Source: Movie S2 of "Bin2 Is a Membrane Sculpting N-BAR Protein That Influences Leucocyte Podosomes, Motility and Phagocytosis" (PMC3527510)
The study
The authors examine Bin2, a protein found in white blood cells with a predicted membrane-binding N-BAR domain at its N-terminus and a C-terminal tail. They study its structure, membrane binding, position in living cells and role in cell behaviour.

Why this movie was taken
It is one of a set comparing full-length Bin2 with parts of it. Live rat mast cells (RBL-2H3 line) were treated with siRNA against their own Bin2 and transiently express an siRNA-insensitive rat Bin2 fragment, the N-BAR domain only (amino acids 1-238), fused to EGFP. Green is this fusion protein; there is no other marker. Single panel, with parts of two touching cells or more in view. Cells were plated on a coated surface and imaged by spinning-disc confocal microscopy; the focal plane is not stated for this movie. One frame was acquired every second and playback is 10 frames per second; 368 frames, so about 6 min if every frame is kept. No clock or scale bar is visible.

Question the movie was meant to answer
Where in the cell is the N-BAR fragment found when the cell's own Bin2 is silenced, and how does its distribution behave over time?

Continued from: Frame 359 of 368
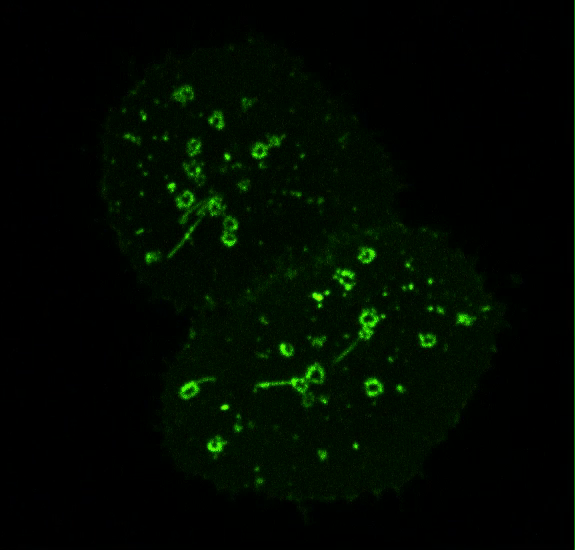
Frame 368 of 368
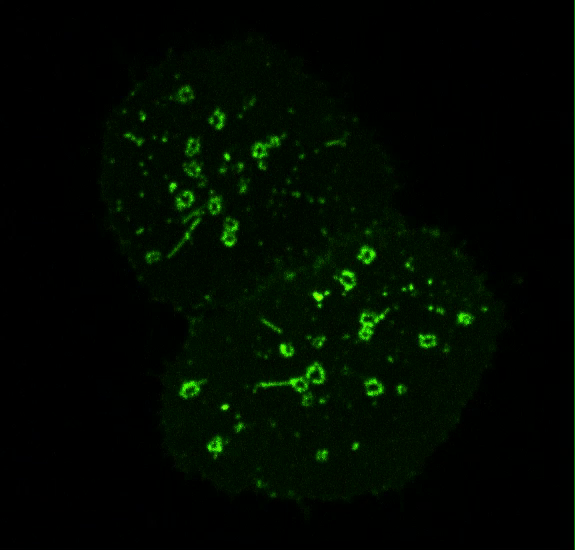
The N-BAR fragment ends the movie as it began, with anchored sites and remodelling tubules. In the lower cell, the tubule from the small body withdraws over about 6 s as a rod emerges from the opposite side of the adjoining ring. That ring, open for only about a minute, narrows and loses part of its rim, so its membrane or coat may feed the rod. The truly long-lived large ring nearby is still open, so stable and labile rings lie side by side.

The dot left by the earlier refilled tubule grows a rod again, extending steadily for about 9 s from a fixed outer end toward the punctum-turned-ring. This third appearance along nearly one path favours a lasting membrane site beside a stable track. In the upper cell, the long tubule separates from its inner ring but keeps its outer end, as scission or unbinding would produce.

The cluster's tubule has stayed attached for the whole movie, and a rosette near the contact opens into a ring. With endogenous Bin2 targeted, the N-BAR domain alone therefore labels rings, puncta and tubules dynamically. Podosome or endosome identity remains unresolved.

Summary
The Bin2 N-BAR fragment presumably binds curved, acidic membrane. In both RBL-2H3 cells it concentrates at anchored puncta, rosettes and rings above a weak diffuse pool. Several lower-cell sites hold nearly the same position from 0 to 367 s, and one large ring stays open throughout, while other outlines open, fill or fragment independently of their neighbours. The upper cell starts with mostly puncta and lacy patches and gains clear rings, notably from 63 to 106 s and again after 180 s.

Tubules extend from, toward or between these sites. Most last seconds. Many grow steadily inward from a fixed outer end, and their loss takes from about 3 s to more than 15 s. One tubule on the lower cell's cluster is attached from the first frame to the last; it lengthens from about 85 to 172 s and loses its outer part near 253–255 s. Motor pulling or microtubule growth could extend the tubes; scission, recoil or unbinding could end them. Some loose patches fade without becoming rings (205–239 s), so recruitment alone does not ensure a lasting site.

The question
The movie answers partly. It clearly shows the N-BAR fragment at discrete rings, rosettes, puncta and tubules, with little enrichment along most of the cell margin (frames 1, 107, 206, 296 and 368). Its distribution is dynamic on a scale of seconds at sites that can last minutes: tubules grow and disappear (frames 162–222), while rings remodel in place.

The C-terminal tail is therefore not required for this pattern, provided silencing was effective, which the movie cannot show; residual Bin2 or another N-BAR partner could help recruit the fragment. The membranes remain unidentified, and overexpression may itself promote tubulation, as reported for the related protein BIN1 (PMC3995651). In the companion movie S1, presumably of full-length Bin2, one cell also shows remodelling rings and puncta, but only short rods and a dense field of puncta. Longer tubules may therefore be favoured by the fragment, but one cell, an unstated scale and unknown expression levels leave this open.

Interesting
1. Labelled tubules reappear along nearly the same path: twice beside the cell contact (frames 162–222), three times in the lower cell (frames 237–368) and twice beside the upper cell's lacy patch (frames 15–56). They keep one fixed outer end and grow inward. This suggests lasting membrane sites beside stable tracks, or persistent tubes that recoat. I am confident of the recurrence and direction, not the cause. Image microtubules and a membrane dye together, then apply nocodazole or block dynein.

2. Puncta, tubules and rings may be states of one membrane site: a punctum with a tail becomes a small ring (frames 337–359), and a recently opened ring loses rim as a rod emerges (frames 359–368). My confidence is moderate, because overlap or cytosolic exchange could mimic conversion. Photobleach or photoconvert single sites, with actin, vinculin and endosome markers to separate podosomes from endosomes.

3. The long-lived cluster tubule grows to a stationary punctum that was there from the start, pauses there (frames 134–158), grows past it, then loses only its outer segment, back to the same point (frames 253–256). The punctum may be an anchor or contact that protects the inner segment. My confidence is moderate, since this is one tubule but the same point acted twice. Cut tubules with a laser on either side of such nodes while imaging membrane and ER markers.

